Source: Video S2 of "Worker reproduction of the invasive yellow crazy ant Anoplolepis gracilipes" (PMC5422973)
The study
The authors collected queenright colonies in Taiwan and set up queenless fragments of 100 workers each, with eggs and brood excluded. They examined the reproductive anatomy of workers, queens and males, genotyped individuals, and observed feeding in the nest.

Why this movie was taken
It belongs to the description of the reproductive system of adult males obtained from a queenless, worker-only fragment, examined alongside males from a queenright colony. A seminal vesicle of a male from the queenless fragment was ruptured and its contents filmed. It is a single-panel view that looks like transmitted-light microscopy; no stain or fluorescent marker is mentioned. The paper does not state the microscope, magnification, medium or frame interval for this movie, and the first and last frames show no scale bar or clock. The field of view differs between those two frames, so the view may shift or cut during filming.

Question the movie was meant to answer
What do the seminal vesicles of these males contain, and does any of the material move by itself?

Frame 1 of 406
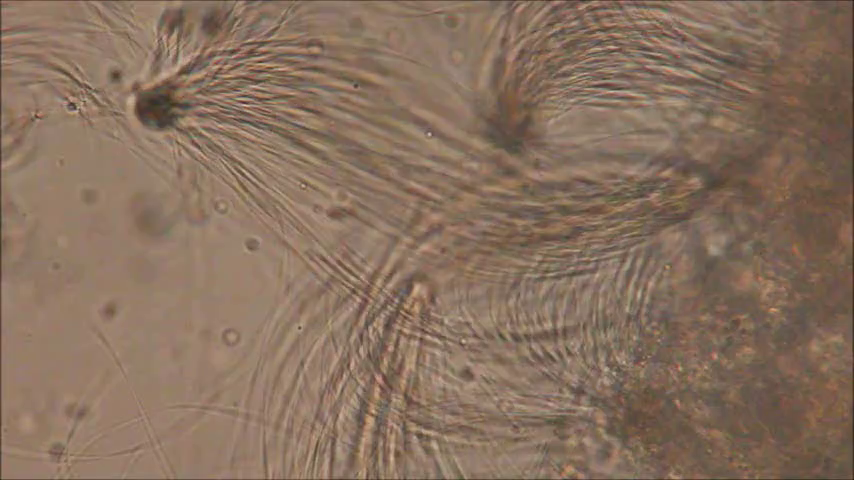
The seminal vesicle is where a male ant stores finished sperm before mating, and this one has been ruptured so its contents spill into the surrounding medium. In ants generally, sperm develop in cysts of sister cells in the testis. They then pass into the vesicles as long, threadlike cells with a slim head and a flagellum driven by an axoneme and mitochondrial derivatives. The male came from a queenless worker fragment, so the test is whether such a male makes real sperm, and whether their flagella still beat.

The vesicle contents are filamentous, as expected for sperm. Most threads lie in ordered, curved sheaves, and several sheaves converge on compact dark points from which the free ends fan out. These points are probably clustered heads, still held together as they were in the cyst, with tails trailing away; sperm bundles of this kind are known from *Cataglyphis* ants. Without a nuclear stain, heads cannot be confirmed. A few single threads lie loose in the clear fluid, so some cells have already separated. The dense granular mass beside the bundles is probably torn vesicle tissue with packed contents.

The smooth, parallel curves could reflect coordinated flagellar bending or simply packing and outflow. One frame cannot show motility; independent bending of neighbouring threads would.

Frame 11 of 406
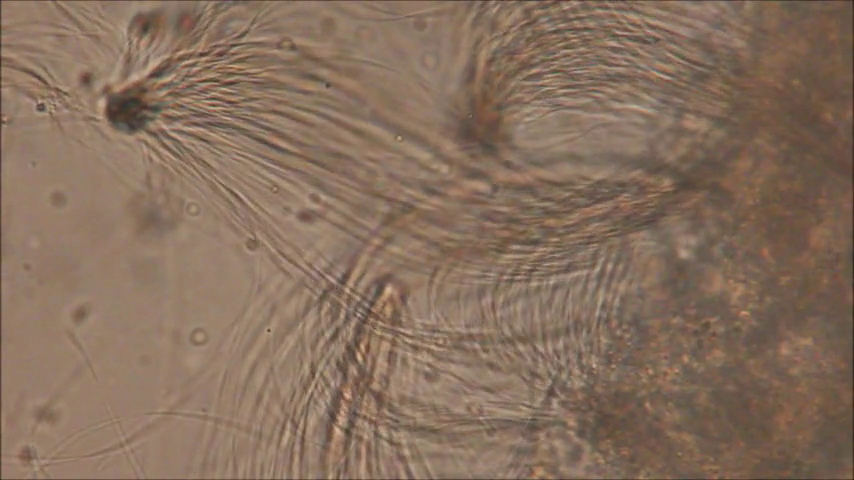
The sperm bundles hold together, and the flagella within them are probably already bending. The clustered points, sheaves, loose threads and torn vesicle tissue all shift together by nearly the same amount, while a few specks stay put and are probably dust in the optics. That shared movement is stage drift or bulk flow of the preparation, not swimming.

Against this drift, the points where threads converge keep almost the same spacing, but the fine curves inside the fans and arched sheaves change. The ripples in the fan alter shape, and the closely stacked curves beside the tissue change spacing and sharpness from moment to moment. Neighbouring axonemes bending roughly in phase would produce such moving curves while the attached ends hold the bundle in place. A focus change is a poor alternative, because the tissue grain and the first gathered end keep the same pattern and sharpness meanwhile. The interval is still too short to follow a bending wave, so beating is probable rather than proven. The loose single threads mostly just drift, with no clear beat of their own.

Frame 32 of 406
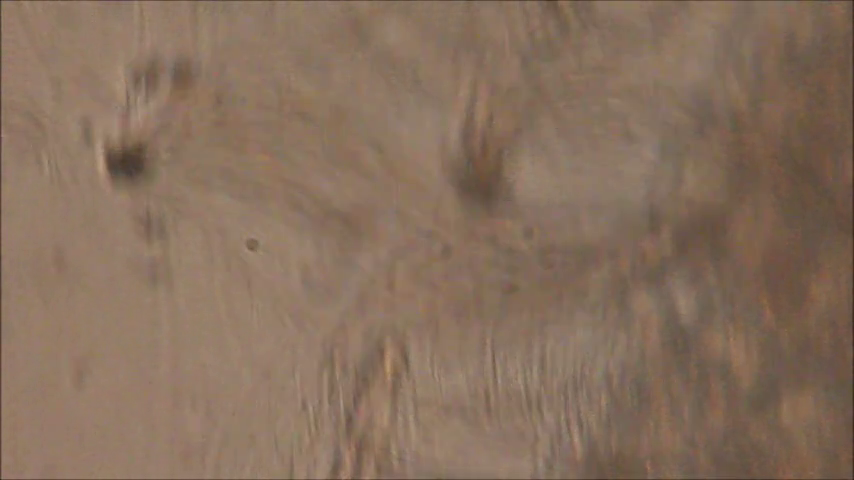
Until the field is displaced, the sperm stay anchored in their bundles, and the evidence that their flagella beat grows somewhat stronger. In the clear pocket under the arched sheaf, fine single threads change tilt and curvature, from oblique to nearly level and then to another arrangement, while the neighbouring convergence point and torn tissue keep their relative positions. Drift alone cannot reshape a thread, so active bending of free flagellar stretches is probable, although different threads coming into focus could contribute. The ripples in the adjoining sheaves also keep changing, without any bundle swimming away or coming apart. This would fit many flagella bending while held together at one end, so that their forces do not add up to net travel.

At the end, all the material is carried together in one direction and the fine threads smear along it, while an optical speck stays put. The operator is probably moving the stage; the lost threads do not mean the sperm dispersed or stopped beating.

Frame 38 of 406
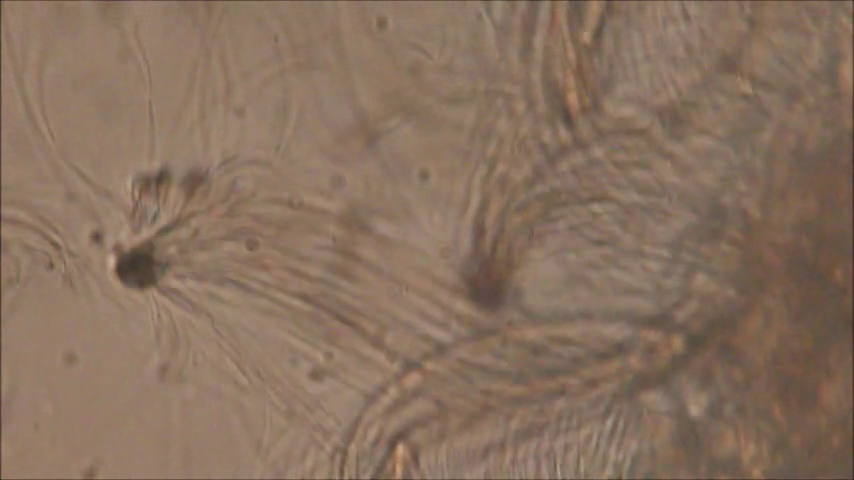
The sperm bundles come through the displacement intact, so the threads that vanished earlier were only smeared by motion. As the shift slows, the same fan of threads reappears from the dark convergence point, with the smaller dark clumps still beside it and the arched sheaf still joined to the torn tissue. The two main convergence points keep nearly the same spacing. The free threads do not stream out behind them, as they might in a strong current, which supports stage movement over fluid flow.

The long tails spread from one compact end, suggesting that something still binds the sperm there, perhaps residual cyst material or a secretion around the heads; no stain identifies it. Fine threads again cross the clear pocket, and ripples return in the sheaves, but their visibility rises and falls with the blur. This interval therefore adds little evidence for flagellar beating: it shows durable bundling, with no bundle swimming away or coming apart.

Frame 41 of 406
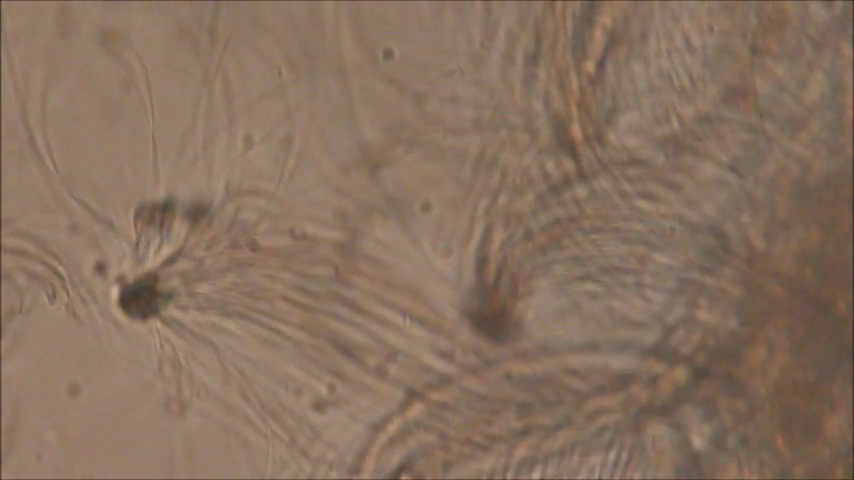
The sperm keep their gathered ends while the whole preparation is still being displaced steadily, and this interval says little about beating. Both convergence points move almost together, so the displacement is not swimming.

In the arched sheaf above the second convergence point, irregular ripples give way to smoother curves, and the pale pocket beneath changes outline. It is tempting to read this as flagella bending. But the threads of that arch lie mostly across the direction of travel, and those are the ones whose fine detail motion would smear away. The amount of detail lost is about what displacement at this speed would cause, so smear is the simpler explanation.

The isolated threads beyond the first bundle run mainly along the direction of travel, and they stay visible with nearly the same curves. That bundle's fan also retains its overall spread. The flagella may be beating, but a few frames taken during stage movement cannot show whether the loose threads are quiet or the bundled ones active.

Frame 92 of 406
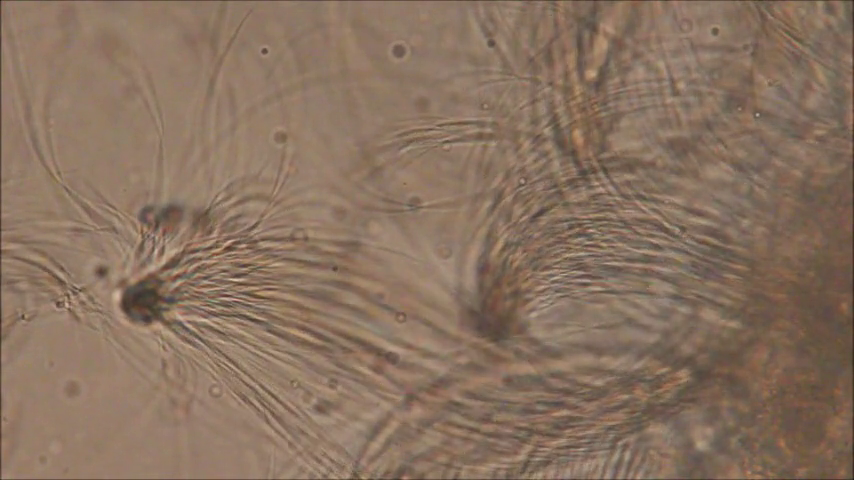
The sperm remain gathered in their bundles, and at least one loose filament is now seen to beat. The stage comes to rest within the first few frames and smear ends, so each sheaf resolves into many fine, wavy threads. Both convergence points then hold almost still, and no bundle swims away. The threads that appear above the second bundle are revealed as the movement stops, not released.

The clearest movement is in a slender filament that rises into clear fluid from the small dark clumps beside the first bundle. It sways from side to side, hardly at all near the clumps and increasingly farther out, and each bend appears slightly later toward the free end. A bending wave that travels outward and grows is expected of an active flagellum; drift or a shaken base would not produce it. Neighbouring filaments farther from the bundle stay almost still, so activity is uneven. Some may be immotile, stuck or beating too weakly to resolve.

In the arched sheaf, the short ripples rearrange from frame to frame while the gathered end and torn tissue barely change. Flagella bending with one end held very probably cause this too.

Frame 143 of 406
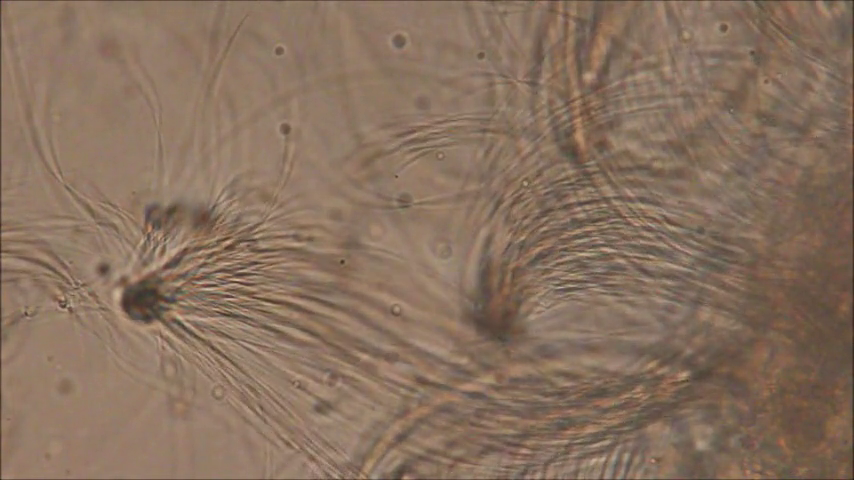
The flagella are beating in this interval, with the plainest evidence again in the loose filament beside the first bundle. Its sideways bends start small near the dark clumps, grow outward and reach the free end a few frames later, repeating about every 7 to 11 frames. Base-to-tip waves are the rule for most eukaryotic flagella (PMC9536576), so the heads or basal ends probably lie toward the bundle.

The threads of the second bundle and neighbouring sheaves very probably beat as well. Both convergence points hold their positions and focus is steady, yet the arched sheaf's ripples shift repeatedly and the strands just above its gathered end bunch and separate. Over ten frames, the fine pattern in the arch is largely replaced, while the tissue beside it keeps its grain. The sheaf below changes its bands back and forth without progressing in one direction.

Small free particles shift by different amounts in different directions, which argues against a steady current combing the threads. Several other loose filaments keep their curves, so motility is uneven. No bundle swims away or comes apart.

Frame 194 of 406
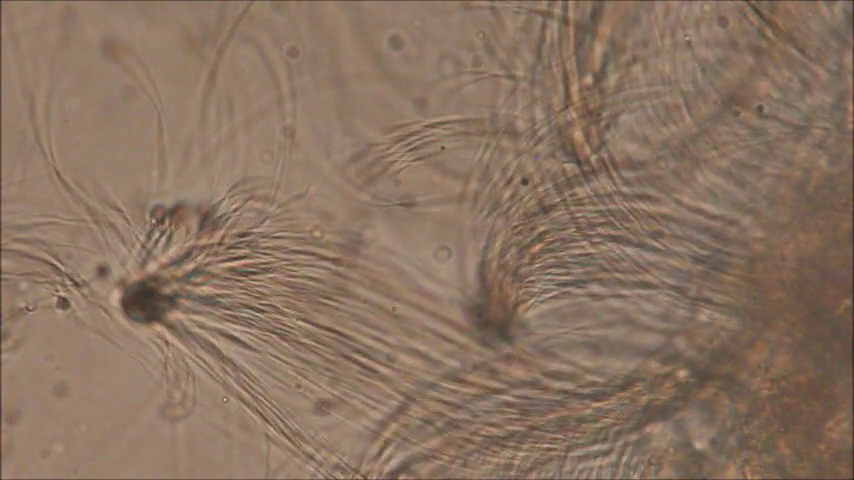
The anchored flagella keep beating through most of this interval, with no sign of slowing or of the bundles coming apart. While both convergence points stay in place, the ripples in the arched sheaf regroup repeatedly, and a fine thread in the clear pocket alternates between nearly straight and gently bent. The loose filament beside the first bundle still sends bends outward from the dark clumps, about as large as before and again reaching the free end last. Another loose filament farther out slides sideways in the second half of the interval, while others keep their curves.

The larger change at the end is mainly a shift in focal depth. Several particles sharpen or blur at once, the second convergence point looks narrower, and a set of oblique threads appears in the pocket. These sperm were probably already there at another depth, not newly released. The first bundle's fan now shows more tails reaching toward the second bundle, so the sheaves appear to overlap in three dimensions.

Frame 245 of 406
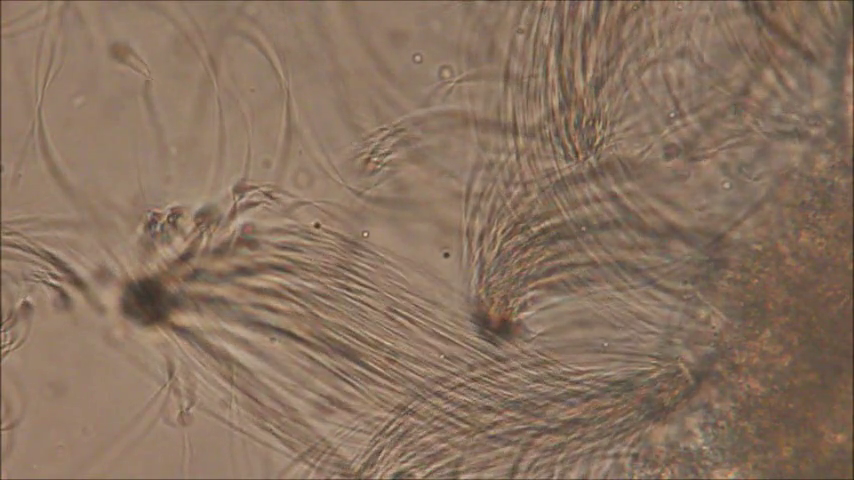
The sperm lie in overlapping layers, and this interval reveals that depth while their flagella go on beating. During the first part, the focal plane moves: the second bundle's gathered end becomes compact and speckled while the first blurs slightly, and a sheaf now stands out crossing over the arched one. That sheaf narrows to another speckled cluster, probably a further group of sperm ends, or threads seen end-on. The fine, nearly level threads in the clear pocket were probably also present before.

Once focus settles, both main convergence points barely move, yet the bands in the first fan and arched sheaf keep regrouping about as much as before. The loose filament beside the first bundle can now be followed to a looped, dark free end. That end swings and changes shape every few frames, and bends still run outward along the filament. The loop is probably a curled tip, since waves arrive there last.

Other loose filaments, seen here as two strands that separate and rejoin, stay almost still beside it. They may be small groups of sperm. No bundle disperses.

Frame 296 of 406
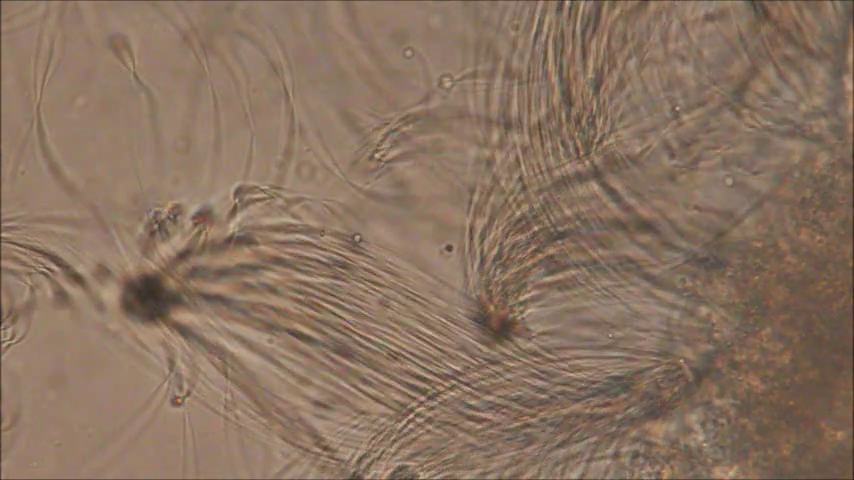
The sperm stay gathered in their bundles, and their flagella continue to beat. Both main convergence points end almost where they began, while bands in the first bundle's fan and the arched sheaf separate and regroup without progressing in one direction. A brief common displacement of the whole preparation is not swimming. The loop-ended filament keeps swinging, with bends that grow outward and reach its free end last, while some filaments near it scarcely move.

Below the first bundle, a second small active structure is visible. It flips within a few frames between a compact dark knot and a pale, open loop, then back again, many times over. The fine threads hanging beside it stay in focus meanwhile, so a slow focus change cannot explain the flipping. It is probably the curled or recurved end of a few beating sperm turning through the focal plane, though threads caught on a moving scrap of debris remain possible.

Two free particles above the fan drift closer together while others move differently, again arguing against a uniform current.

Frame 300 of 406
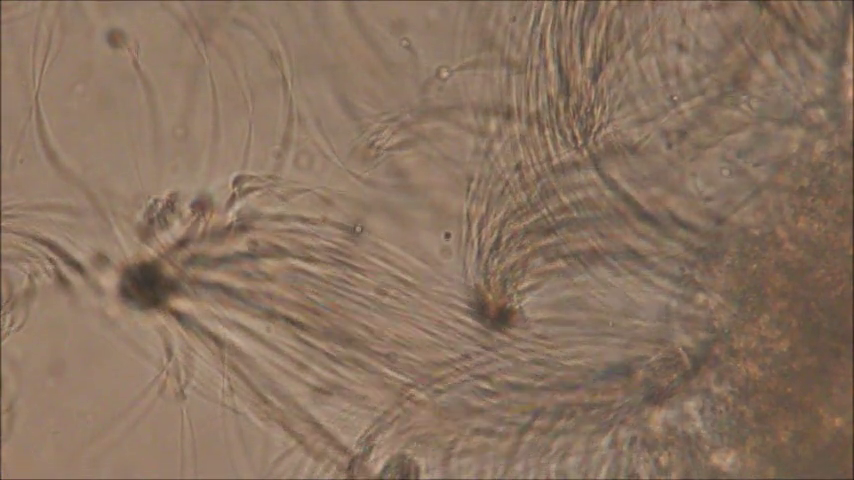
The sperm stay in the same bundles, and two small free ends go on beating as the stage begins to move. The whole preparation shifts together by a small amount, faster with each frame, and the two main convergence points keep their spacing, so nothing swims or comes apart.

The small knot below the first bundle opens from a compact dark spot into a pale loop within about two frames. At the same time, the looped end of the loose filament beyond the bundle closes from a teardrop to a compact dark spot. Both made the same changes repeatedly while the stage was still, so this is probably continued bending of curled flagellar ends, not a new focal depth.

The fading of fine tails in the fans and of the nearly level threads in the clear pocket has another cause. They lie mostly across the direction of travel, so the start of movement smears them, while filaments lying along it stay sharp.

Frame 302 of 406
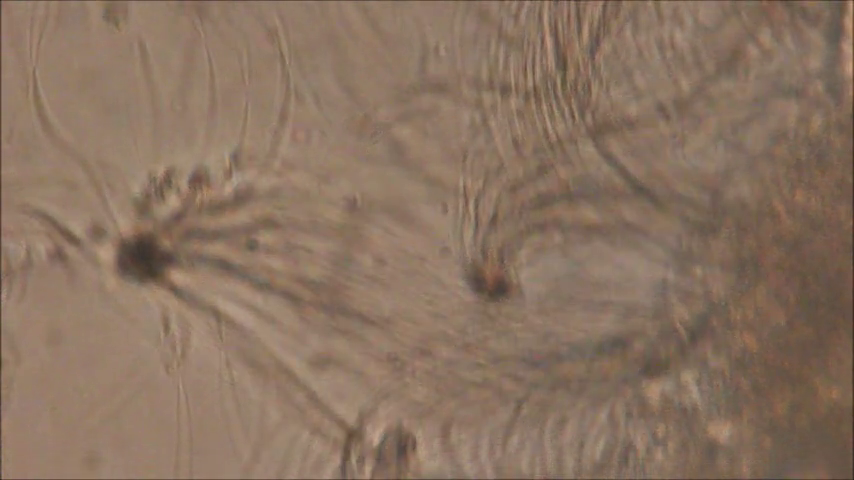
The sperm stay in their bundles, and the sudden loss of fine tails from the first fan is motion smear, not flagella detaching or stopping. Both main convergence points are carried in the same direction by almost the same amount as the stage speeds up. The fan's tails, which lie mostly across that direction, merge into broad bands, and the nearly level threads in the clear pocket disappear.

Threads lying along the direction of travel remain distinct. These include the paired threads hanging below the first bundle, the loose filaments above it, and a row of closely spaced curves beneath the lower sheaf. This selective loss fits smear; defocus would soften threads of every direction. The closely spaced curves probably belong to another sheaf lying behind the lower one. Both gathered ends remain dark, as expected if many sperm ends are packed there, perhaps within residual binding material.

The interval is too short and too smeared to show flagellar beating.

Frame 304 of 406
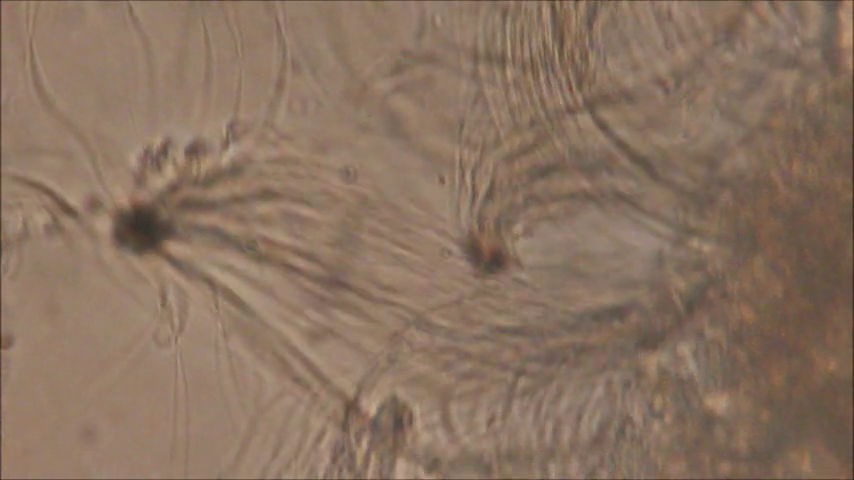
The sperm tails in the first fan are still attached to their bundle: as the stage slows slightly, the broad bands resolve again into separate, finer threads. This confirms that the recent loss was not detachment. Both convergence points shift together by nearly the same amount, so this is again movement of the preparation, with no swimming.

With the tails partly visible again, the first bundle's threads can be followed past the second gathered end and into the sheaf beneath it. The two groups therefore probably overlap, with long flagella from one running over or under the other. A slender curved strand also appears between the second bundle and the dark body below the fan. That body seems to gather threads too, so it may be another cluster of sperm ends, or debris that has caught them.

The long loose filaments mainly travel with everything else. The smear is too strong here to judge beating.

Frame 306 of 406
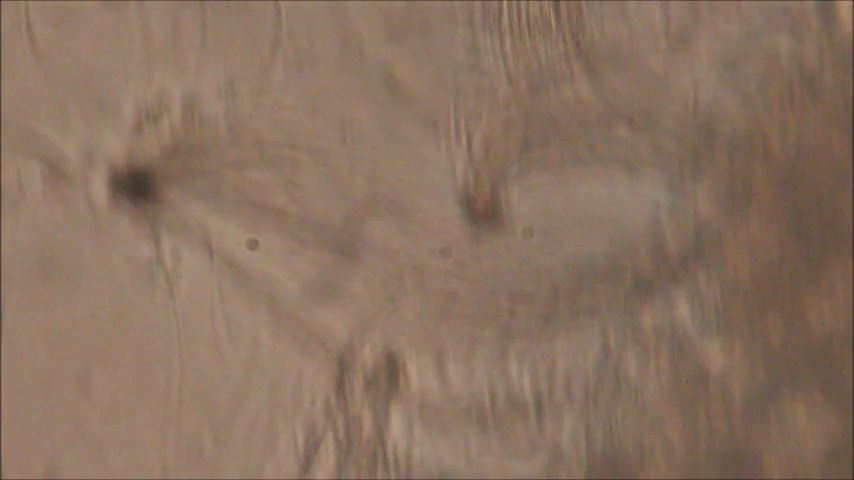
The sperm stay in their bundles while the whole preparation is carried along in one direction, about twice as fast in the second half of the interval. Both gathered ends travel together and keep nearly the same spacing, while two small specks hold still and are therefore probably dust in the optics. This is stage movement, not swimming.

The first fan's fine tails fade into broad bands again, but threads lying along the direction of travel survive, including those hanging below the first bundle and rising from the second. Tails lying across that direction are the ones lost, as expected from motion smear.

The bundles are displaced without coming apart, so their ends remain firmly joined. Flagellar beating cannot be judged here.

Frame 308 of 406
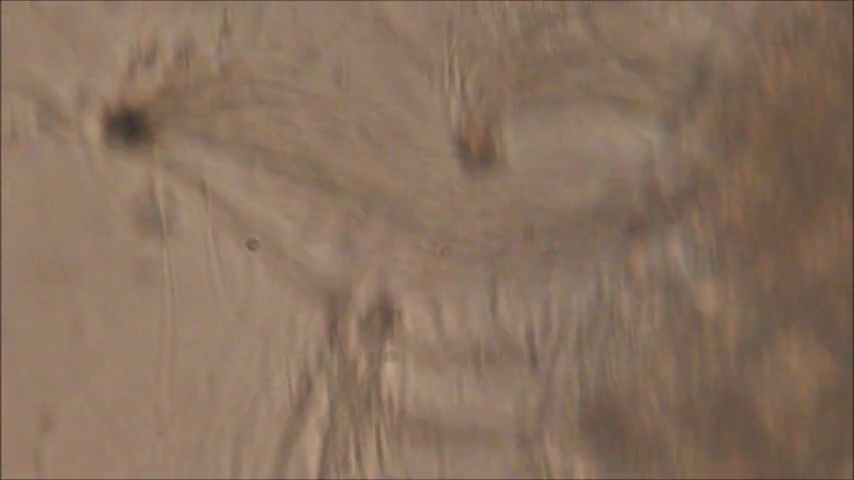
The sperm stay joined in their bundles as the preparation keeps moving the same way at a fairly even pace. Both gathered ends and the dark body below the fan travel almost equally while an optical speck stays put, so none of this is swimming.

The first fan's tails remain blurred into broad bands, and threads lying along the direction of travel stay visible, so motion smear still governs what can be seen. A soft, round spot below the first bundle does not travel with the sperm. It is probably dirt in the optics, and not the small knot of threads, which is carried on with its bundle.

As the field shifts, more threads come into view trailing from the dark body, and the lower edge of the first fan still runs to it. This modestly supports a third cluster of sperm ends, overlapping the first bundle's tails, although debris that has caught the threads remains possible. Flagellar beating cannot be judged here.

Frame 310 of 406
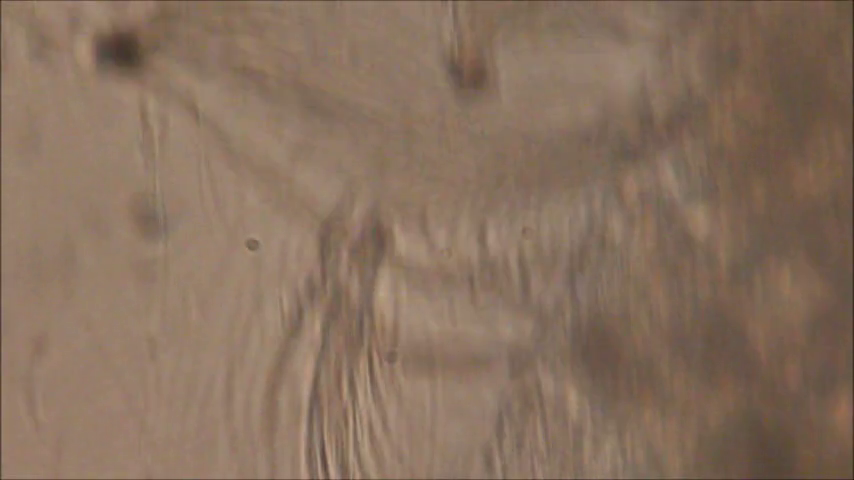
The sperm stay joined in their bundles while the stage keeps moving, and the view takes in much more of the threads gathered below the first fan. Both main convergence points and the dark body there travel almost equally, so this is not swimming.

The dark body now looks like two neighbouring ends, each trailing long, gently curved threads into a shared sheaf. Having so many threads drawn into it makes a cluster of sperm ends, perhaps two adjacent ones, likelier than debris, though no head can be confirmed. The first fan's lower edge still reaches it, probably as overlapping tails.

The soft round spot below the first bundle still stays put as the sperm pass it, as dirt in the optics would. Threads along the travel direction survive while crossing ones blur, as smear predicts. Flagellar beating cannot be judged here.

